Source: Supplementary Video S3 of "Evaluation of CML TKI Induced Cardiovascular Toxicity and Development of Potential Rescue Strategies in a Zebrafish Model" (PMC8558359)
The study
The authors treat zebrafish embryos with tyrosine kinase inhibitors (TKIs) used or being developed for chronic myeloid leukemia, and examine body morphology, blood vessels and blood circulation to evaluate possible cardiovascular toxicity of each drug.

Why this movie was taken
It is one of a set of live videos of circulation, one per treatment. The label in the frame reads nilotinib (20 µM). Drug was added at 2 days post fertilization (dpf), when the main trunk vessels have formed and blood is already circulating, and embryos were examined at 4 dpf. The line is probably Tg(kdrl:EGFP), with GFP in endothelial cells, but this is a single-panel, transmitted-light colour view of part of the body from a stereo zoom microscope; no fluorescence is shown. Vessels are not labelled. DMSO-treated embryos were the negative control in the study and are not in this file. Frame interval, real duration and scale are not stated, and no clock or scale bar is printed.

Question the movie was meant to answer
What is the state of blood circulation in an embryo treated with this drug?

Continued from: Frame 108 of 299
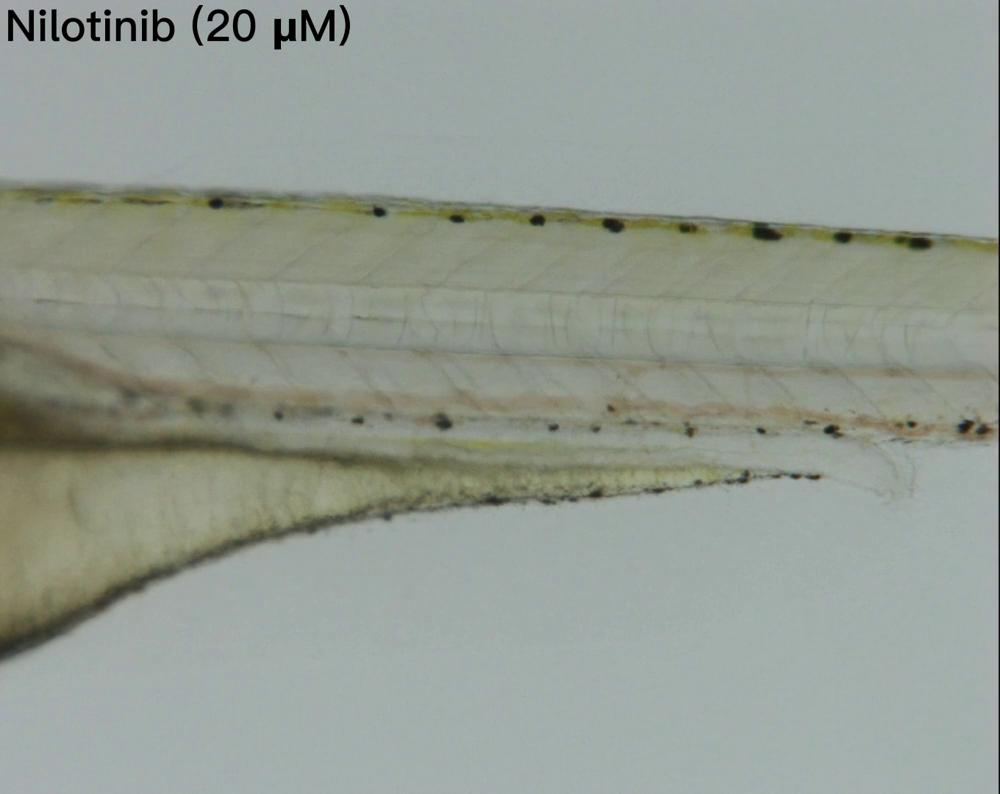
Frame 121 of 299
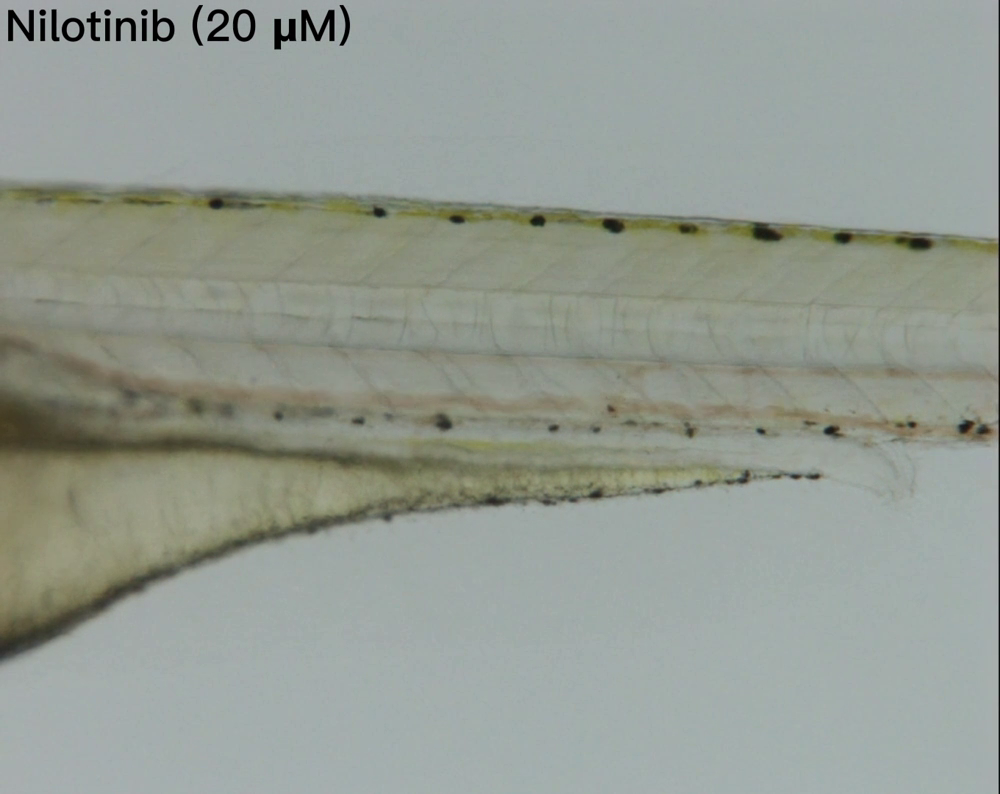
Erythrocytes continue headward in the probable cardinal vein. Behind the arch over the gut, denser and paler patches pass toward the heart at about one muscle segment every 17 frames, much the same rate as before, so venous return is steady and not failing. Toward the vent the drift is also headward but slower.

Changes in image sharpness alter the faint tint too, but they would not make patches advance steadily in one direction, and the muscle beside the vein shows no such advance. Blood is not accumulating or draining, so inflow and outflow are balanced while cells move through. The probable aorta keeps its faint tint toward the tail without a movement I can follow, so the arterial half of the circuit is still inferred from the venous half.

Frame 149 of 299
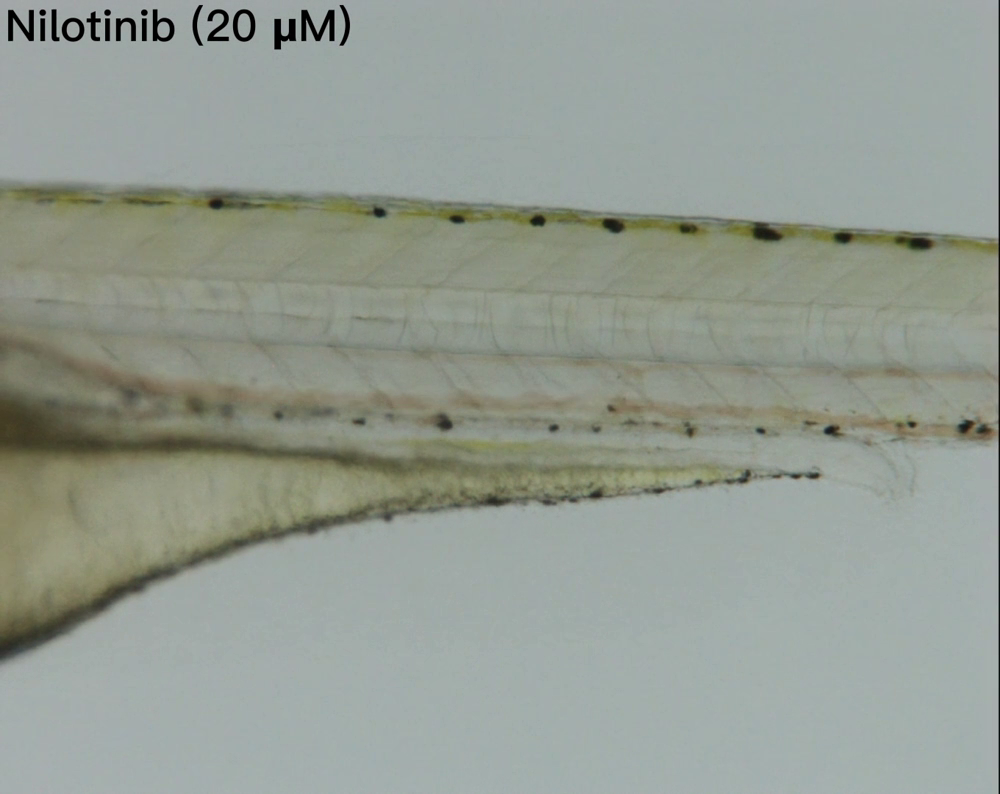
Erythrocytes in the probable aorta can now be followed tailward. Under the notochord, above the rear yolk extension, a stretch with few cells opens and slides toward the tail by more than one muscle segment, behind a denser group moving the same way. In the vein below, patches of blood move headward over the same frames. Opposite movement in the two vessels shows that the circuit is running, with the heart driving blood out to the tail and back.

The pale stretch in the aorta means that the arterial blood is unevenly packed, briefly almost free of tint. Its pace, roughly one segment every 17 to 20 frames, is similar to that in the front part of the vein. In healthy embryos the aorta is fast and pulsatile, with peak velocities around 2.5 mm/s at 2 dpf and only modest change to 5 dpf [PMC1955438]. Without a time scale I cannot say how far below this the flow here is.

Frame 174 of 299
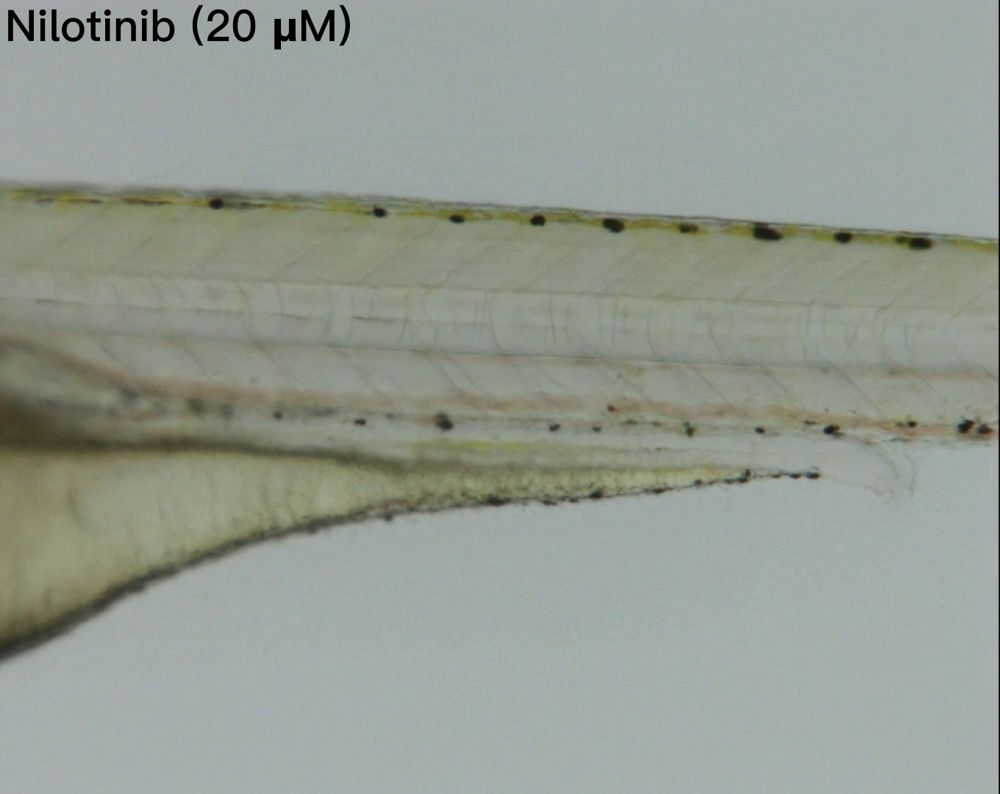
Erythrocytes keep circulating in both directions. The pale stretch in the probable aorta slides on tailward by about one more muscle segment, until it lies above the vent region, while blood in the vein behind the arch moves headward at one segment every 14 frames or so. The two together confirm the opposite flows seen in the previous interval.

A faint reddish strand has become noticeable beneath the vein, next to a melanophore between the vein and gut behind the arch. It was barely there before. Erythrocytes collecting in a small gut vessel could cause it, but the gut wall is slowly shifting here, which could also bring a blood-filled vessel into view. It is far too small to affect the main circulation, and neither bleeding nor a clot can be claimed from it.

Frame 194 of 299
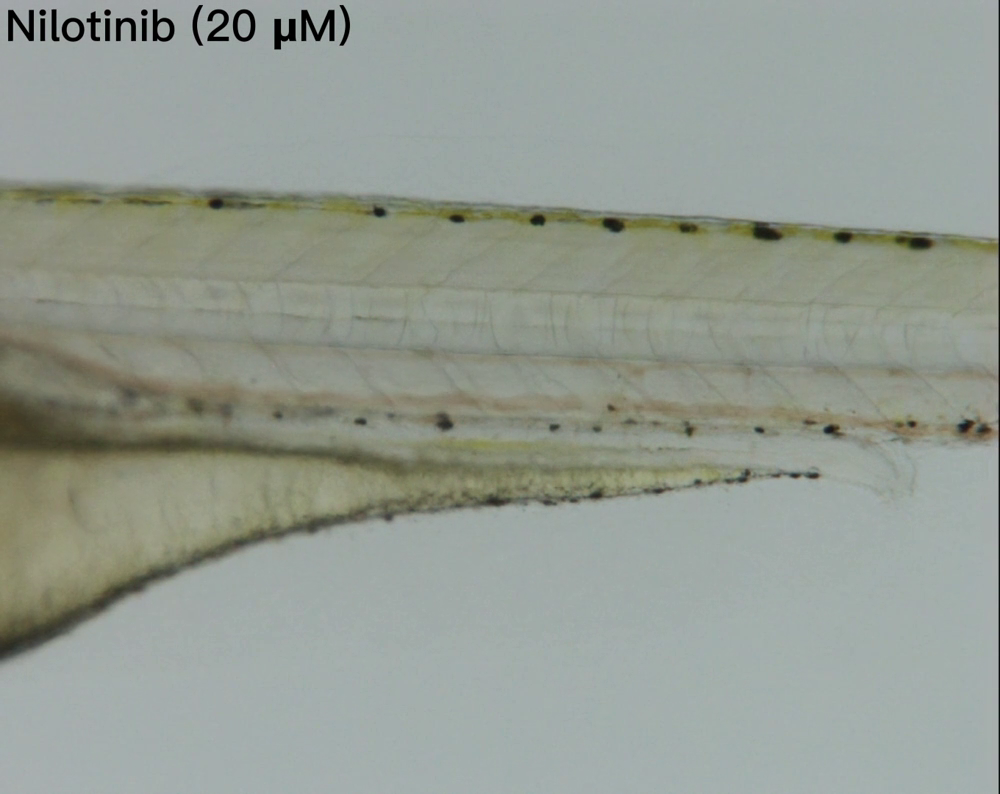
Erythrocytes continue headward in the probable cardinal vein at about one muscle segment every 17 frames behind the arch, and the tailward drift in the probable aorta goes on. The pale arterial stretch now lies above the vent, where it moves more slowly. Flow may be slower there, or a fixed darker patch on the aorta at that level may hide its edge.

No heartbeat surge can be made out in either vessel. In healthy embryos of this age the ventricle beats roughly two to three times a second and arterial cells surge with each beat, but the frame interval is unknown and the aorta barely resolved, so the missing pulse says little about rhythm. The net flow itself is evidence that the heart is pumping. The strand beneath the vein persists without growing much.

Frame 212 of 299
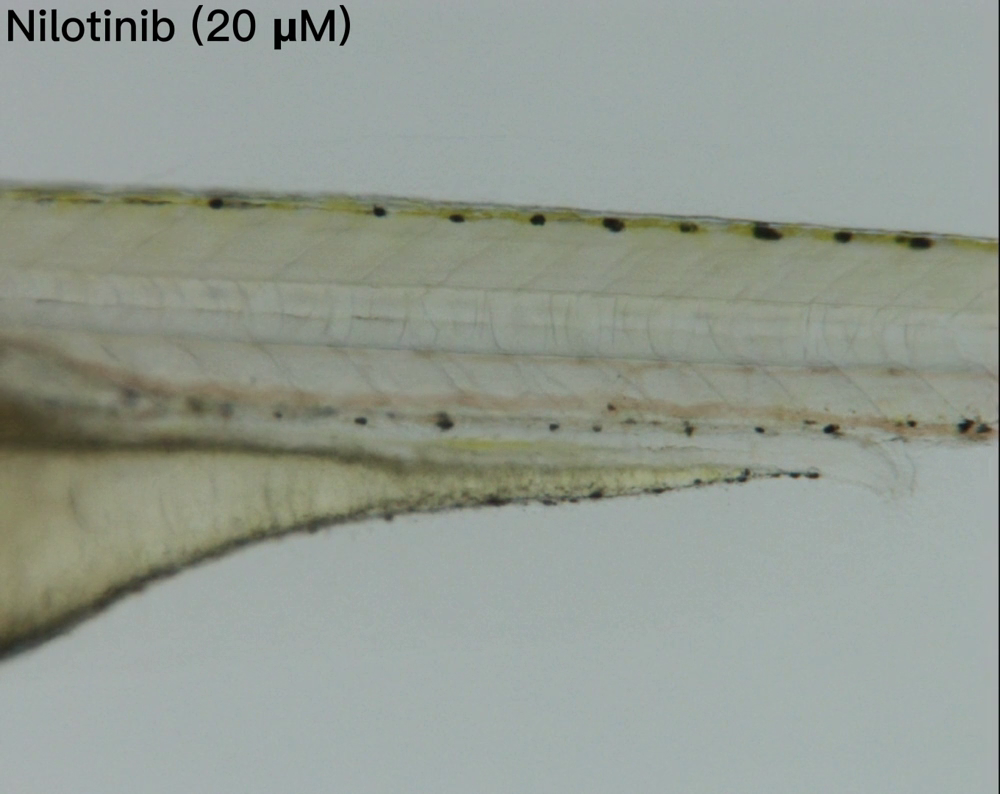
A denser group of erythrocytes now travels tailward in the probable aorta, covering about one muscle segment above the rear yolk extension. In the probable vein below, a paler stretch moves headward as it climbs the arch over the gut, and patches toward the vent follow more slowly. Blood is therefore still moving out along the artery and back along the vein.

The small patch of tint under the notochord, above the fixed dark spot, varies in strength but stays in place. It lies where a side branch appears to leave the aorta, so cells entering that branch could make it come and go, although the variation is close to flicker. Nilotinib's link to arterial occlusion in patients makes the arterial side the more important one to test: the aorta in this region is open and carrying cells.

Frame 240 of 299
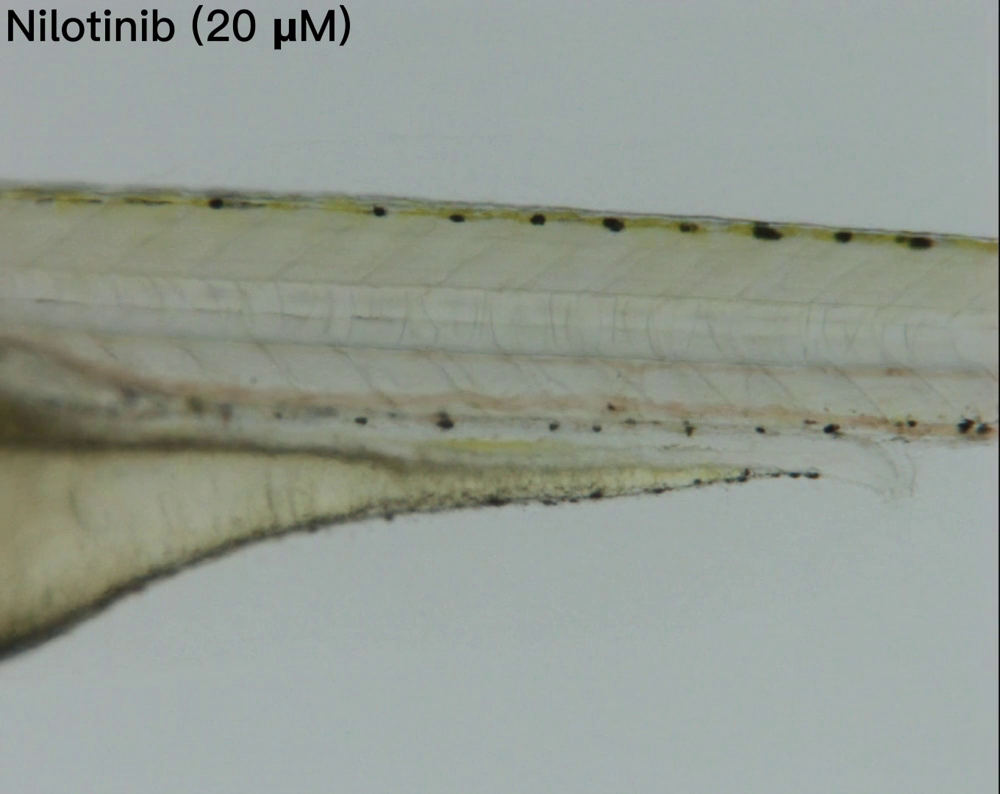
Erythrocytes circulate clearly in both vessels. In the probable aorta the dense group from the previous interval moves on tailward until it nears the vent, then slows and spreads. In the vein a pale stretch climbs the arch headward at about one muscle segment every 17 frames, with denser groups behind it doing the same. The vein stays filled as they pass.

The small patch under the notochord and the faint strand sloping from it toward the fixed dark spot lie where a side branch seems to link the aorta level with the vein; this may be the base of an intersegmental vein. The spot is too dark for a few erythrocytes and is probably pigment. The separate reddish strand beneath the vein, between it and the gut, is now stronger. Erythrocytes may be collecting in a small gut vessel, or the slowly lifting gut wall may be bringing one into view.

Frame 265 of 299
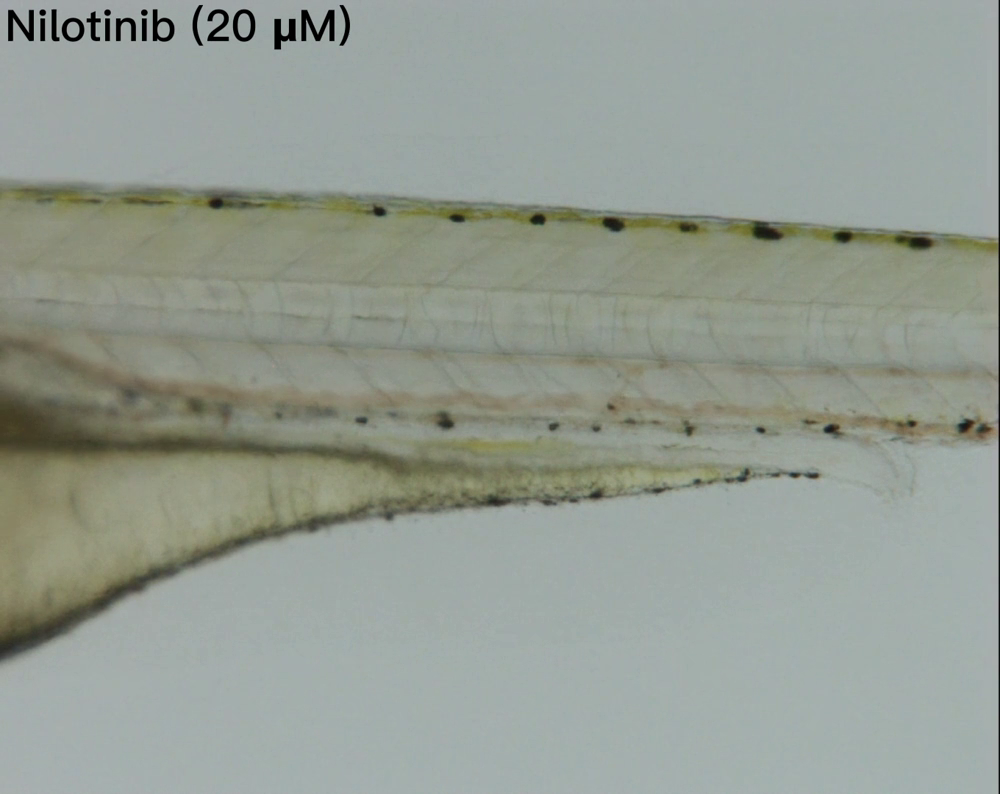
Erythrocytes keep returning headward in the probable cardinal vein, at about one muscle segment every 18 frames behind the arch and more slowly toward the vent. No distinct group marks the probable aorta in this interval, so arterial movement cannot be followed. That does not mean it stopped: venous return continues at the same pace, and evenly packed arterial blood leaves nothing to trace.

The reddish strand beneath the vein, near the gut, remains strong, so whatever brought blood into view there is lasting and not flicker. Nearby, melanophores on the gut side have slid a little tailward, and the gut's border with the yolk is lifting further back along the yolk extension, so the gut wall is moving. The fixed dark spot at the vein's upper edge stays put while blood passes beside it.

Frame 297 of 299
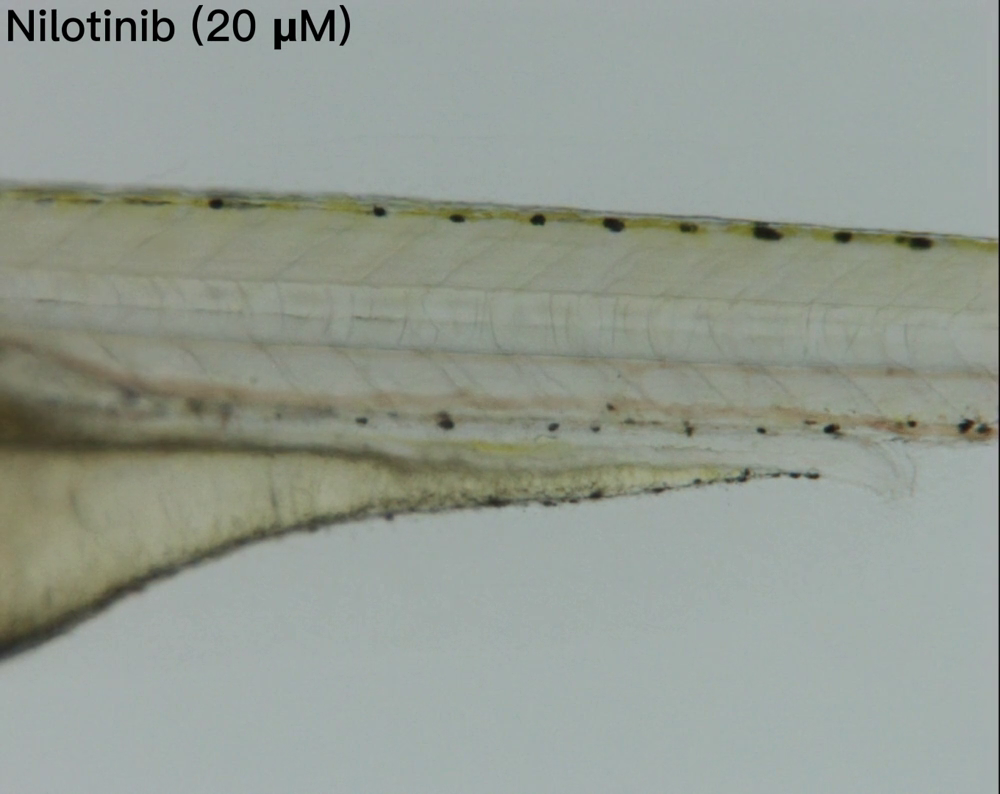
Erythrocytes are still moving headward in the probable cardinal vein as the movie nears its end, both behind the arch and toward the vent, and the vein stays filled at the same width. The probable aorta again shows no group that can be followed.

Over the whole movie, this nilotinib-treated embryo keeps a working trunk circulation: venous blood moved headward from the early frames on, and between about frames 121 and 240 groups and gaps of cells in the aorta moved the opposite way. There is no ballooning, draining or pile-up in the main vessels. The blood is patchy enough to follow, which the study's DMSO embryo's is not, so flow may be slower or less evenly packed than normal, but with no time scale and one embryo this is only a suggestion. The small reddish strand beneath the vein persists; whether it is blood held in a gut vessel or a vessel brought into view is unsettled.

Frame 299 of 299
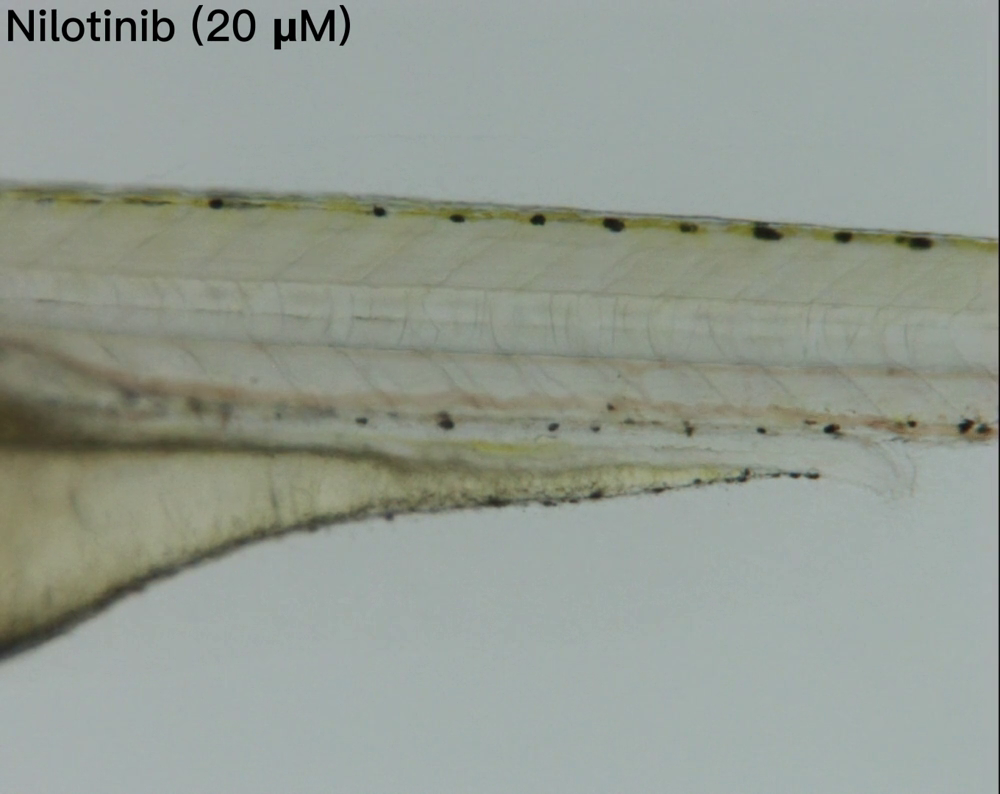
The trunk circulation shows no resolvable change across these last frames, because the interval is too short. At the pace seen earlier, venous blood would advance only about an eighth of a muscle segment, and the faint tint varies by about as much from frame to frame. The vein keeps its width, the probable aorta keeps its faint tint toward the tail, and the dark spot at the vein's edge stays fixed.

Single erythrocytes, only several micrometres long, blend into one tinted column at this magnification. What can be followed are groups of cells and the paler stretches between them, and these need ten or more frames to show their direction. The stillness here is therefore not a stop in flow: over the preceding frames the vein was still carrying blood headward.

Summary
In a 4 dpf zebrafish, the heart normally drives erythrocytes tailward in the dorsal aorta, through intersegmental vessels, and headward in the posterior cardinal vein. This nilotinib-treated embryo keeps that circuit running. Groups of erythrocytes and paler stretches between them move headward in the vein from the early frames to near the end, at about one muscle segment every 17 frames behind the arch over the gut and more slowly toward the vent. In the aorta, a pale stretch (frames 131–185) and a denser group (frames 197–233) move tailward. Real time is unknown, because only frame numbers are available.

The vein keeps its width, with no ballooning, draining or growing pile-up of cells. A very dark spot at its upper edge stays fixed while blood passes beside it, and is probably pigment. The trunk stays straight and its muscle quiet. Beneath the vein, the gut's border with the yolk dips and then lifts, and a small reddish strand appears near the gut.

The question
The movie answers this mainly: blood is circulating. Headward movement in the vein is clear in frames 67–98 and 212–240, and tailward movement in the aorta in frames 121–174 and 194–240. The muscle between the vessels shows no such movement. The same test finds no flow in the vein of the study's ponatinib (3 µM) embryo, where a patchy blood pattern stays in place, so it separates moving from standing blood. The aorta is about as wide and as strongly tinted as in the DMSO embryo.

It does not show whether flow is normal. Blood here is uneven enough to follow, while in the DMSO embryo no groups can be followed. That fits slower or less evenly packed flow under nilotinib, but control flow may just be too fast or too even to trace. Speed in real units and heart rhythm cannot be read, the aorta is unresolved for much of the movie, and this is one embryo. In another study, nilotinib did not significantly raise sub-lethal effects in zebrafish embryos [PMC8781212].

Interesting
First, venous blood travels in groups with paler stretches between them, such as the one followed from frame 57 to 102. Slow flow with cell clumping, or uneven return from side branches, could cause this. I am sure the groups move, but not why they form. High-speed imaging of a red-erythrocyte reporter such as gata1:dsRed in treated and DMSO embryos would tell.

Second, the reddish strand between vein and gut is barely visible at first, noticeable by frames 149–174 and strong after about 220. Erythrocytes collecting in a small gut vessel could explain it, but so could gut movement bringing a vessel into view. Confidence in the change is high and in the cause low. Imaging with kdrl:EGFP and gata1:dsRed would show whether the cells lie inside a vessel and move.

Third, the gut's border with the yolk dips below the arch around frames 34–55 and later lifts, with both changes reaching further tailward over time. Nearby melanophores slide slightly headward and then tailward, by about a twentieth of a muscle segment. This is probably a slow gut wave; regular weak movements that propagate tailward are known at 4 dpf [PMC8821699]. Longer recordings of the gut in treated and DMSO embryos would test whether nilotinib changes it.

